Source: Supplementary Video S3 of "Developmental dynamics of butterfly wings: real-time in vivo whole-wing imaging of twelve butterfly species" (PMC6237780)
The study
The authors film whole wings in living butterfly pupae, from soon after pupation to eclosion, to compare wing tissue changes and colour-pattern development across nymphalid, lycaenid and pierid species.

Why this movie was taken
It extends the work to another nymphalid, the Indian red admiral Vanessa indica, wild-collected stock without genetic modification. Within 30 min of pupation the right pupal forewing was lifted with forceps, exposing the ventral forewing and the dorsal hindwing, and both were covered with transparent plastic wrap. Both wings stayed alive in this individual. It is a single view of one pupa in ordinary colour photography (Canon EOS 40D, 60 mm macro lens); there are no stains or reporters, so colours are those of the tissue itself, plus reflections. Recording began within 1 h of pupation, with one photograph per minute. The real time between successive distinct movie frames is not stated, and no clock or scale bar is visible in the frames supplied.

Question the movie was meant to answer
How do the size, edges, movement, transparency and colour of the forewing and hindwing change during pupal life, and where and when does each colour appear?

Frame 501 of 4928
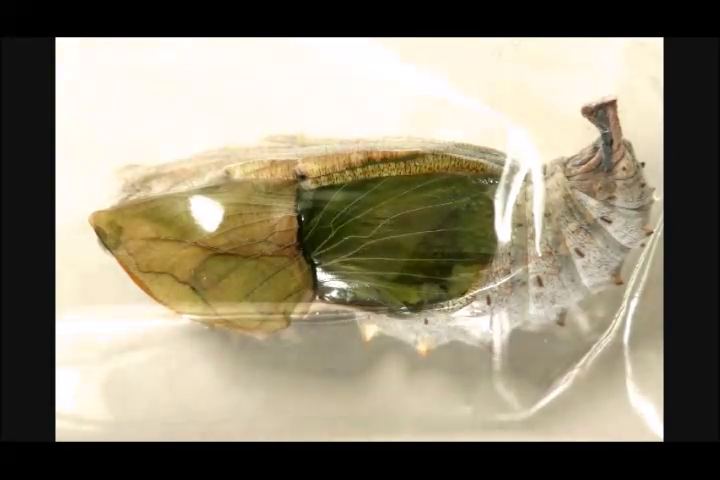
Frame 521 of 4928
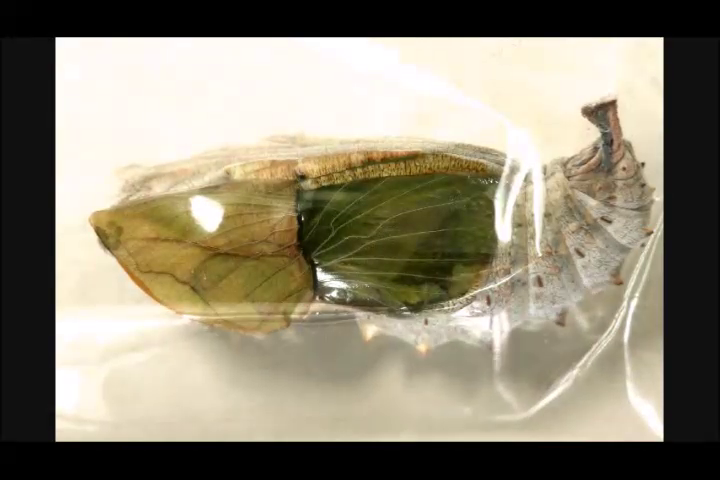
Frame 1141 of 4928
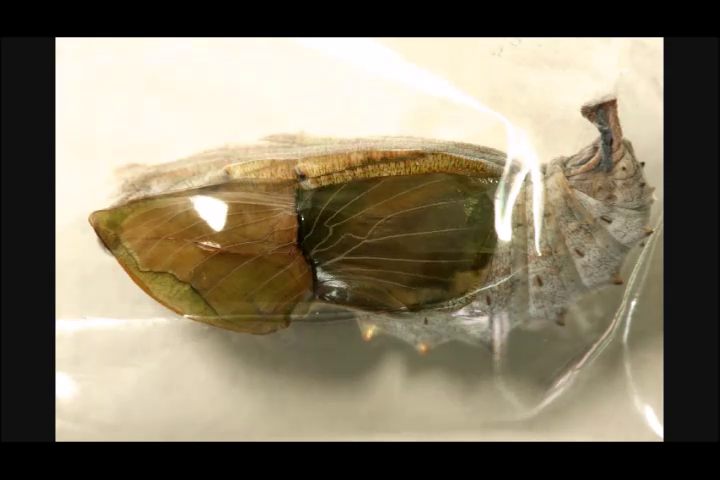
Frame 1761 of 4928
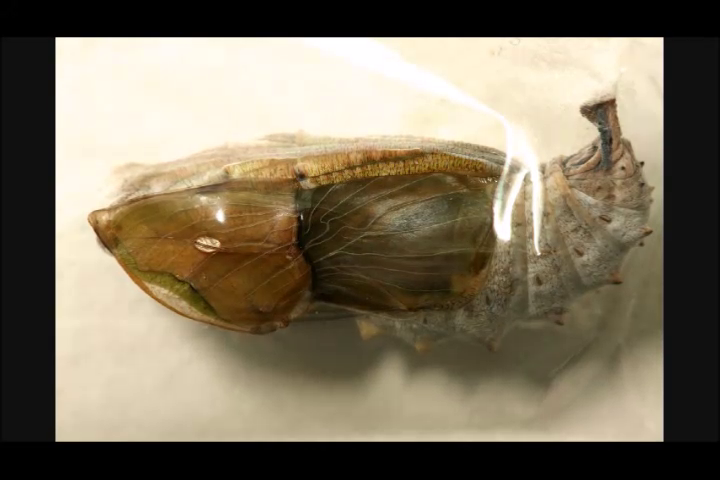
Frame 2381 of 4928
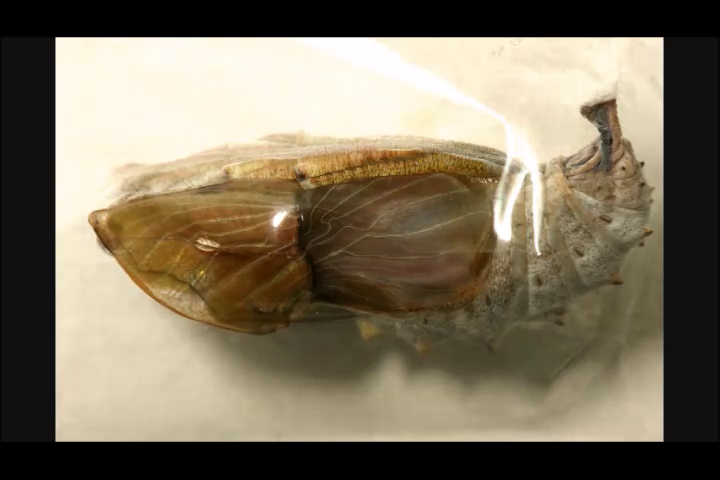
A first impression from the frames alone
Tracheae near the hinge become wavier while the distal wing stays smooth. Seen: the basal tracheae begin as fairly straight lines with one shallow kink (1, 422). They show a clear bend by 844-985 and several loops by 2381-2531, while the outer tracheae stay smooth. This spans the pulses and the lasting sideways slide, and my notes did not explain it. Known: in Drosophila pupal wings the hinge contracts and stretches the blade. Inference: a basal contraction may be buckling the tracheae while distal tissue spreads, so the pulses could be steps of one slow hinge-driven reshaping. Alternatives are tracheae growing longer than the tissue holding them (perhaps slack for later wing expansion), or a clearer view as the wing changes transparency.

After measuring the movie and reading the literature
Wing air tubes slacken from preformed bends
In one living red admiral pupa, bends already present in the air tubes of the inner hindwing slowly sharpened while the outer tubes stay almost straight; two pupae of a related butterfly show the same start but then also get wavy outer tubes, which extends the 'loosened tracheae' the authors had already reported.

No experiment here identifies the cause: the hinge is hidden under the lifted forewing, cells are not visible, and nothing was perturbed. What can be settled is the shape of the air tubes.

The hindwing of a butterfly pupa is supplied by tracheae already in place when the pupa forms. In this Vanessa indica, five of five traced tubes become more crooked in the inner wing while all five outer parts stay nearly straight to frame 1450. The most bent goes from 1.06 to 1.27 in path over straight-line length, its neighbour from 1.01 to 1.09, and a third from 1.03 to 1.12 before partly relaxing; two change little. Drift is too small to explain this, and the tubes are visible throughout, so clearing tissue does not either.

The bends are not new. A hook and a step are present in frame 1 and sharpen in place. Similar hooks sharpen in two of two Junonia almana hindwings, but there outer tubes later turn wavy as well, for example T5 from 1.003 to 1.053 and from 1.003 to 1.033. So the smooth outer wing is not general.

I favour slack from tissue shortening or shifting along tubes that do not shorten, but only at about 0.45. Four of eight texture windows slide hingeward by 4-10 px, three slide outward and one is flat. The timing is also imperfect: one tube had most of its slack by frame 1405, before most of its sliding. The tracker had no known-shift control. Hinge contraction, known from Drosophila, and tube growth remain possible.

The pulses idea is unresolved, leaning against. All 12 caught transients push the bend outward, opposite to the lasting drift, and it springs back; slack also grows before the first one. Yet gains near transients are somewhat larger (0.0129 against 0.0083, p=0.096), and sampling every 18 min misses most pulses, whose cycle is 10-20 min in a related species.

The source paper already has the core. It says tracheae appeared loosened in J. almana, labels them in Fig. 2 and suggests shrinkage of the entire tissue; V. indica is called largely similar. Its figure of this pupa, Fig. 4, labels no tracheae. An earlier J. orithya paper has pulses but no slack tubes in the passages searched. What is left as new is descriptive: the numbers, the base-first order in three of three hindwings, and the sharpening of existing bends.

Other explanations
1. Active hinge contraction as in Drosophila (about 0.25). For: slack is basal first in 3 of 3 hindwings. Against as sole cause: distal T5 goes from 1.003 to 1.053 in S1 and from 1.003 to 1.033 in S2, ending higher than basal T5 (1.027 in both). Not testable: hinge hidden.
2. Tubes grow longer than the tissue (about 0.2). For: much of the slack in T3 appears before its tissue moves. Against: no direct evidence; no marker of tube length.
3. Pulses are steps of the reshaping (about 0.1). Against: 12 of 12 caught transients move the T2 apex outward (0.8-4.1 px), opposite to the lasting drift, and it returns; sinuosity rises from 430 to 650 before the first caught transient. For: the lasting gain near transients is larger (0.0129 against 0.0083 per 8 kept frames, circular-shift p=0.096) and the apex trace has plateaus and drops. Sampling is about 18 min and published pulse cycles are 10-20 min, so most pulses are missed: unresolved rather than refuted.
4. Changing transparency: rejected for basal tubes up to about 1600; the same tubes are visible from frame 1 and landmarks move 10 px.
5. Effect of lifting the forewing and the plastic cover: not excluded; all three traced hindwings were exposed this way.

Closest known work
PMC6237780 (source, opened): same phenomenon, loosened tracheae, and a shrinkage explanation, in J. almana; no measurement, no basal-first order, no mention of preformed bends. What is left as new is that description only.
PMC3931798 (opened, passages): J. orithya hindwing, contraction pulses of 10-20 min and moving tracheal branches; searches for loosened, wavy, winding, curved, tortuous or bent found nothing.
PMC4574473 (opened, passages): Drosophila hinge contraction against cuticle anchoring reshapes the blade; mechanical analogue, no wing tracheae in the passages read.
PMC13255644 (opened, passages): wavy cuticle and epidermis and buckling in butterfly pupal wings; no tracheal bending in the passages read.
PMC7617321 (abstract only): hinge contraction and Fat-Dachsous.

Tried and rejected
Whole-region phase correlation gave a false 25 px jump in the mid-wing and is not used there (a check failed on a software argument). A wing-margin kymograph was dominated by a moving deeper boundary and not interpreted. In S1, T2 basal is unreliable because the tracer cuts the hook, and T3 distal did not become wavy (1.012 to 1.010). In S2 the first bin (650-868) precedes a camera move and is discarded, T2 distal stayed straight (1.003), and late T3/T4 distal traces partly leave the tube at the outer end. Vanessa distal values after about 1700, and all values after 2600, are degraded by scale growth. A known-shift check of the texture tracker was not run.

